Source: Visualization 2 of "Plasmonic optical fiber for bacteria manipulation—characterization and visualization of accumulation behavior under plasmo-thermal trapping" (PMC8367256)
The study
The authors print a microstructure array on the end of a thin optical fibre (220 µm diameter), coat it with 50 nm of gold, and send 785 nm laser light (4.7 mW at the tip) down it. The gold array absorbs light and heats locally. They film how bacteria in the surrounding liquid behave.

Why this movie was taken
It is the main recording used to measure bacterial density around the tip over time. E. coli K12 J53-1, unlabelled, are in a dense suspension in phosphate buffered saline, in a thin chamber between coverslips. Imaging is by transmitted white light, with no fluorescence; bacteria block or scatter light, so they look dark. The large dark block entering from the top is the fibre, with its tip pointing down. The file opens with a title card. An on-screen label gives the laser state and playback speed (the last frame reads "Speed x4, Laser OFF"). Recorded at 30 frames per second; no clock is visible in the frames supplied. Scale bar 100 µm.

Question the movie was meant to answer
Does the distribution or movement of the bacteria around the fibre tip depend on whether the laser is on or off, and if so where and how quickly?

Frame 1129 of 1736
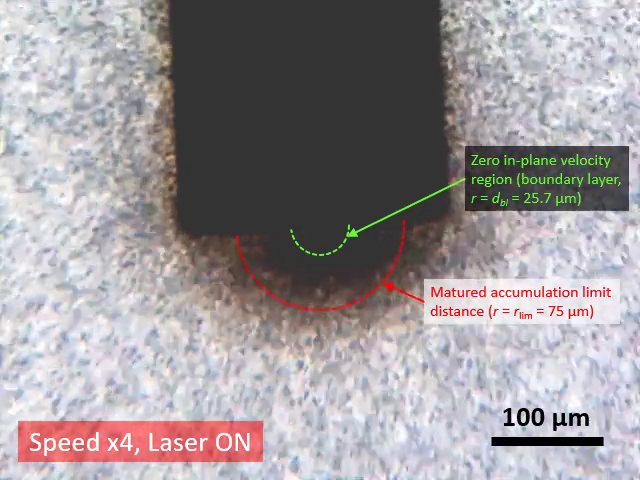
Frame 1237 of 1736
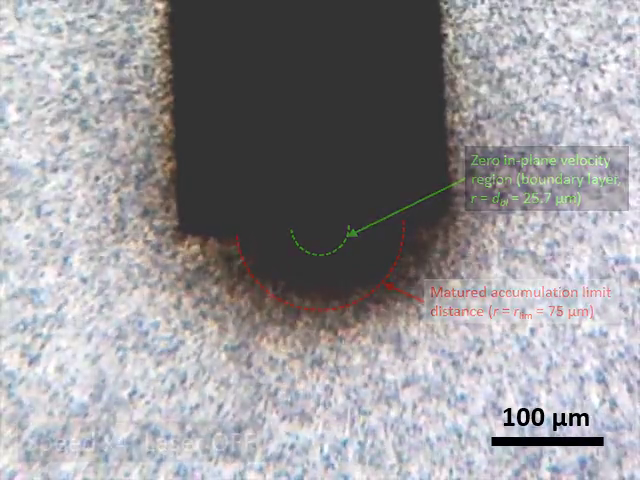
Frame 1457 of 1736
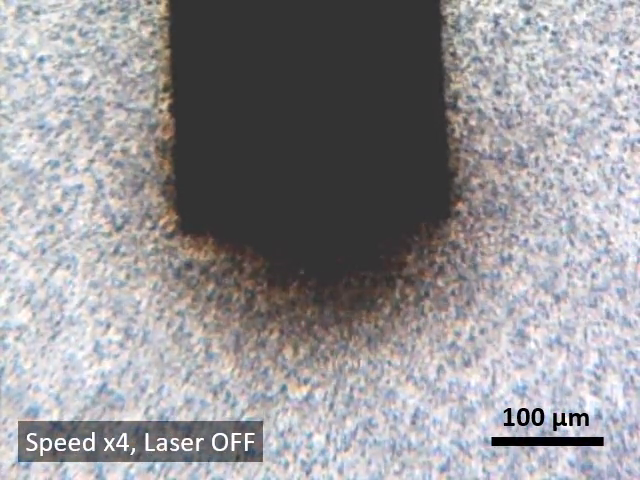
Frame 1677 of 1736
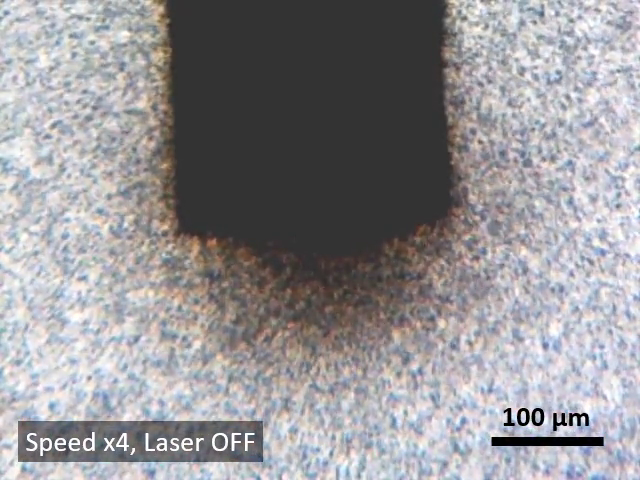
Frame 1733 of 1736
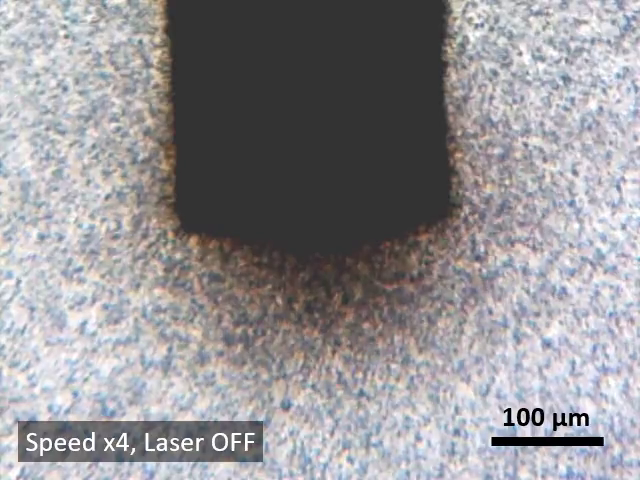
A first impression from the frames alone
After laser-off the cloud spreads by slow collective outward creep, not by Brownian diffusion alone. Seen: the core loosens over about a minute while the outer haze thickens. Measured in earlier notes: the grain pattern creeps outward at 0.2-0.3 µm/s while single grains jitter at about 0.4 µm²/s. Established: that diffusion gives only about 7 µm in 58 s, and heat leaves within about a second. Inference: the dense cell cloud slumps as a gravity current along the chamber floor. Reverse diffusio-osmosis from an ion gradient left by heating, or slow residual flow, are alternatives. The authors' label 'diffusion' would then be incomplete.

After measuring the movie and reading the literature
Released bacterial cloud spreads by drift, cause unsettled
After the heating laser is switched off, the bacteria around the fibre tip drift outward together at about 0.2 micrometres per second and their cloud widens faster than random jiggling allows, but a similar outward drift was already there before the laser came on, so it cannot be credited to the cloud slumping under its own weight.

The test that matters most went against the first reader's explanation. They said that creep also present before any heating would refute it. In this movie it is present. In the 1.4 s before the laser, 93 of 120 measured windows already drift outward, at 0.14-0.25 µm/s. The last 21 s after switch-off show the same speeds and pattern, including beside the fibre shaft, far from the tip. My earlier claim of no pre-laser drift was a misreading and is withdrawn.

What stands is the description. After switch-off the core thins and the haze widens: contours beyond 120 µm move out by 20-35 µm in 64 s. A diffusion fit needs D of 5-12 µm²/s, while single grains give about 0.3-0.4. So 'diffusion' is incomplete if it means Brownian motion. The grain pattern also moves outward as a whole. The method recovers known shifts, finds the laser-on inflow and returns zero on simulated Brownian grains.

The sequence is more complex than reported. In the first seconds 0 of 21 windows at 170-225 µm and 10 of 70 beside the shaft move outward; they are drawn inward, as leftover thermal convection would do. By the end 21 of 21 and 69 of 70 move outward. The simplest account, about 45%, is a weak background flow that existed before heating, was overridden, and returned.

Two things keep a density-driven slump alive at about 30%. At 90-130 µm all 13 windows move outward from the start, while cells farther out still move in. In Visualization 3 there is no pre-laser drift, and 16 of 17 windows near the cloud turn outward in the first half minute after switch-off. Against that, a second off period there is not significant (11 of 17), and drift beyond 500 µm later equals that near the cloud. Visualization 4 cannot test this because the laser stays on.

The cause is therefore untested. No frame gives depth after switch-off, and density-matched buffer, an inverted chamber and a long laser-off baseline are missing.

The paper plots the density after switch-off and says the cells 'slowly diffuse away'. Its tracking and velocity maps cover laser-on only. The nearest other paper opened, PMC8901786, reports release of heat-assembled beads without a spreading mechanism in the passages read. What is new is a set of drift measurements in two recordings, of limited interest until a proper baseline is filmed.

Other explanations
1. Density current: the heavy cloud sinks and spreads (30%). For: the immediate outward motion at 90-130 µm; in Visualization 3 creep near the cloud appears only after heating (7/17 to 16/17 windows); dark fronts move faster than in-focus grains (0.4-0.5 vs 0.2; about 1 vs 0.1 µm/s), as if most spread were at another depth; rough Stokes scaling allows it. Against: similar drift before heating and beyond 500 µm in Visualization 3; the larger-looking cloud has no faster grains; no depth view, matched-density or inverted chamber, so the deciding tests cannot be run here.
2. A few swimming cells (12% as main cause of haze widening): about 3% swimmers could give effective D 5-12; would not move the whole grain pattern.
3. Leftover thermal flow as cause of the outward part (5%): in this plane it should be inward; it is a good account of the early inward phase.
4. Ion-gradient phoresis/osmosis (3%): should fade; 90-130 µm is steady to 65 s.
5. Imaging or velocimetry artefact (4%): synthetic null is zero, fibre edges fixed.
6. Brownian diffusion alone (1%): misses D by 10-30 times.

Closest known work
Nearest: PMC8367256 (opened), the same recording: haze spread after switch-off plotted and called diffusion. Left as new: the measured grain drift, its early inward phase, the pre-laser drift and the mismatch with Brownian D.
PMC8901786 (passages opened): heat-assembled silica beads disperse into a 'swarm' when a 785 nm laser stops; same release event, no spreading mechanism in the passages read.
PMC7985151 (passages opened): light-induced bacterial assembly by convection; no slow post-off spread in the passages read.
PMC5662569 and PMC7644619 (passages opened): laser-heated toroidal or thermal convection moving particles; no post-off cloud in the passages read.
PMC10026375 (passages opened): model of flow driven by dense colloid and solute; the physics of the density-current rival, in a drying channel.

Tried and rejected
My first reading (density current about 55%) rested on 'no pre-laser drift'; the window count in a check contradicts that for Visualization 2, so it is withdrawn. Earlier pre-laser estimates showing inward drift included frames after laser-on. Subtracting a uniform field drift does not remove the pre-laser outward pattern (+0.12 to +0.30), so it is not simple translation. Overlap between windows was reduced (28 px step, Hann weighting), but neighbours are not fully independent, so standard errors are somewhat too small. Diffusion fit assumes OD is linear in column density; the core is clipped and excluded. Static-mean subtraction is unstable at long lags in short windows. Scale-bar and phase-correlation code failed; fibre edges were used for drift. Visualization 3 is limited by 2.25 µm pixels.

